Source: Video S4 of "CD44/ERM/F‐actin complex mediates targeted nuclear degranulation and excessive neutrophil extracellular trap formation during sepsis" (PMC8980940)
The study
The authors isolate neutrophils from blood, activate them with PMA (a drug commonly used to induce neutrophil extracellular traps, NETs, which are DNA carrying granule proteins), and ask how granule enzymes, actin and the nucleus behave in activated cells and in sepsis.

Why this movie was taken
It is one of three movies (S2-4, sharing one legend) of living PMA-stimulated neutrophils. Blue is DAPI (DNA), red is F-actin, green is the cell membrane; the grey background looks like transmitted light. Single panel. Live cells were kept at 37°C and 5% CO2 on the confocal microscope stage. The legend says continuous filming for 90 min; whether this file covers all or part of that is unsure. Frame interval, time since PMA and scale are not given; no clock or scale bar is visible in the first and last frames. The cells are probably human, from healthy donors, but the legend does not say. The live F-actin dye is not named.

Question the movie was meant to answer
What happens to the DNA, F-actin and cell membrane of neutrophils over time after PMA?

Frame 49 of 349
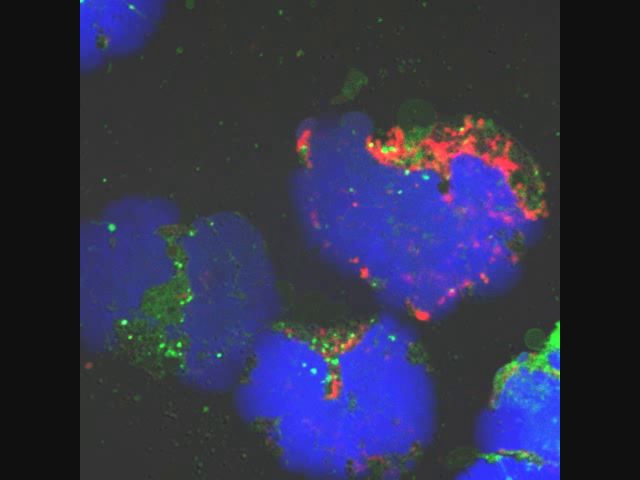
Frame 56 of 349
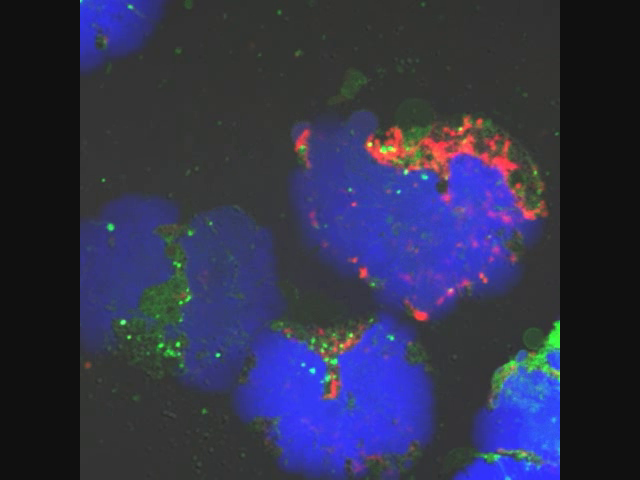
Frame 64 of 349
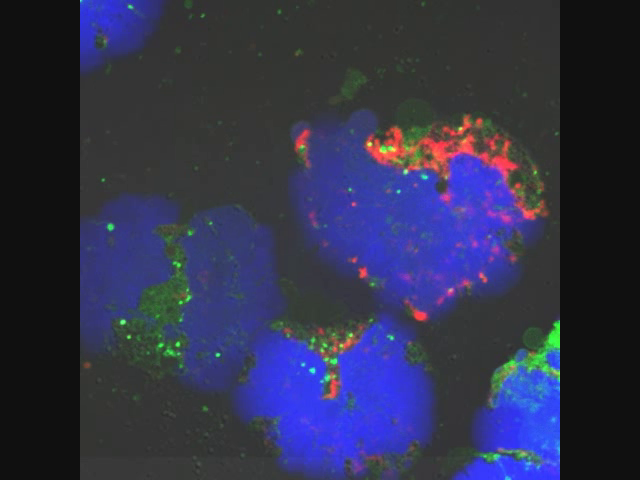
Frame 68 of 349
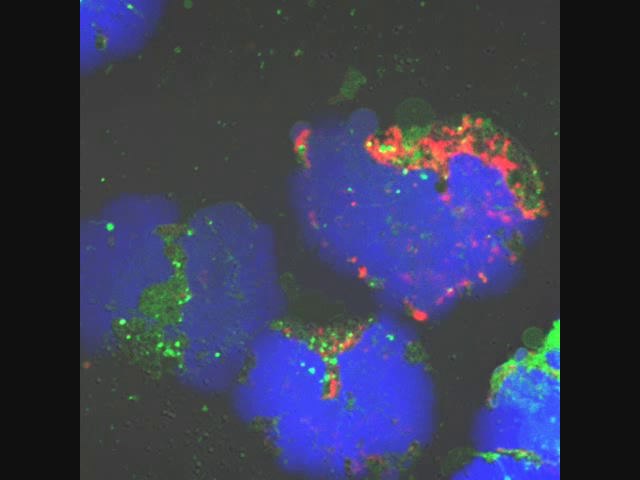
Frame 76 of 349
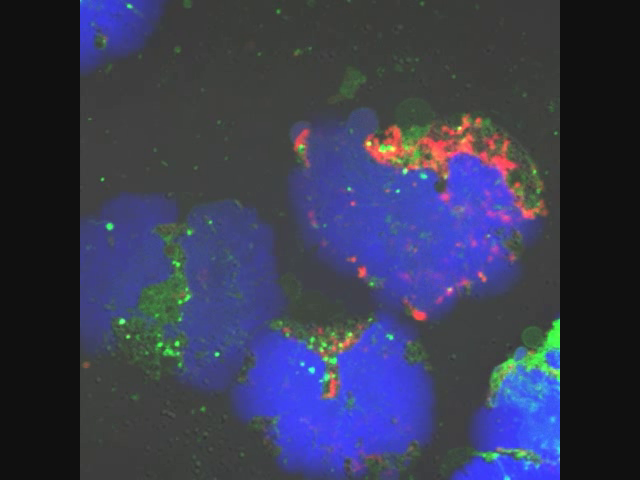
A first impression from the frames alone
The DNA front expands past internal landmarks that do not move apart. Seen: the granules beside the slot, the slot itself, the shoulder island and the largest cell's peripheral clumps keep nearly the same spacing from frame 49 to 349, while hazy DNA spreads beyond them and surrounds the island. Inference: if the whole chromatin mass swelled as one elastic body, embedded landmarks should separate and the slot should close or widen. Loosened DNA may instead permeate past a fixed cytoplasmic and actin scaffold, with expansion concentrated at the outer margin. Alternatively, the landmarks stick to the coverslip while DNA swells above them. Either reading refines the idea that chromatin swelling pushes the cell contents outward.

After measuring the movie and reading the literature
Released DNA spreads past stationary neutrophil remains
Late in one movie of dying neutrophils, granule and actin remains kept their spacing in 3 of 4 measured cells while DNA kept spreading, clearly in one cell and only faintly in the other two.

When a neutrophil makes a NET, its chromatin swells, fills the cell and escapes. The reader noticed that late in this movie DNA spreads while granules and actin clumps keep their spacing. In 3 of 4 measured cells the spacing changed by about 0.3% or less from frame 51 to 345, and the spots drifted with debris on the glass. In the fourth, cut by the image border, they moved.

The DNA advance is clear in only 1 of those 3 cells. The left cell's upper half-maximum edge moved 32 px, or 37%, at nearly constant brightness, beside a granular island that looked unchanged. In the two cells the reader named, half-maximum edges moved 0-7% and interiors dimmed; most of the apparent front is a faint skirt. Slot width and encirclement of the island were not measured.

The tracker can see movement. S3 shows the same cells earlier, and wedge-cell spots there spread from 0.675 to 1.0. Yet DNA radius grew about 90% while landmarks grew 48%, so coupling was partial from the start and faded rather than switching off. In S4 one granule inside the left cell's DNA stayed still until about frame 75, then moved about 30 px outward; this was read by eye because tracking failed at its release.

The simplest account is that remains are stuck to the glass and freed chromatin spreads past them. That is inferred. There are no z-stacks, adhesion controls or rupture markers, so glass adhesion, height effects and the role of rupture are untested. The left granular island stays DNA-dark, which argues against DNA permeating it, although other islands contain some DAPI signal. DNA texture away from landmarks strained about 8% in the left cell, but only 9 of 27 patches survived; the other two cells gave no detectable strain. Expansion concentrated at the margin appeared in one of four windows only, so I do not claim it.

No independent field confirms the effect. In S1, landmarks grew 1.8% and DNA radius 3.4% over the same interval while the signal halved: inconclusive. Unstimulated and cytochalasin-treated cells showed no DNA cloud by eye.

The source paper describes DNA release and membrane rupture only, in the passages, legends and figures examined. Neubert and colleagues already describe swelling, bursting and release. Remains left behind after bursting follow easily from that picture and do not contradict it. What is added is a measurement in one field, of modest interest.

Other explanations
1. DNA permeates through a fixed scaffold, about 10%: for, some granules stay still inside DNA, and shoulder islands carry DAPI of 19-28; against, the left granular island stays at DAPI about 0 and the wedge slot region near 0 while DNA advances beside them.
2. Landmarks at the coverslip with DNA swelling above, about 15%, and it may combine with the best account: for, co-drift with debris in focus and soft DNA edges; against, the dark island. Undecidable without z-stacks.
3. Dimming, scaling, focus or diffusing stain only, about 10% overall: unlikely for the left cell, but a serious rival for the wedge and largest cells, where half-maximum edges moved 0-7%, the wedge core dimmed about 46%, and gap haze rose 8 to 33 and 4 to 22.
4. Insensitive tracker: rejected.

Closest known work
Nearest opened: PMC6138659 (Neubert 2018; passages read). Same: live PMA-treated neutrophils, isomorphic chromatin swelling that fills the cell, bursts the membrane and releases the NET. Different: the passages read do not compare granule/actin remnant spacing with the DNA front after rupture. Left as new: that measurement, in one field.
PMC6781793 (passages read): neutrophils adhere to glass and PMA NETosis does not need adhesion; makes anchoring plausible, does not test it.
PMC7502743, PMC5423591, PMC10418979: search openings only. PMC7132277 (Thiam 2020): not available, so a closer precedent may exist there.

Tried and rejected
Uniform elastic expansion of cell contents: not seen in 3 cells. Stage drift, repeated frames and the frame-44 gain step: handled. Bleaching as sole cause: left-cell DAPI stays steady. Not usable: S3 DNA radii of the largest and left cells (noisy). Texture strain in wedge and largest cells: inconclusive. Margin-concentrated expansion: seen in one of four windows, not claimed. Clean two-stage switch: dropped, because coupling was partial throughout.

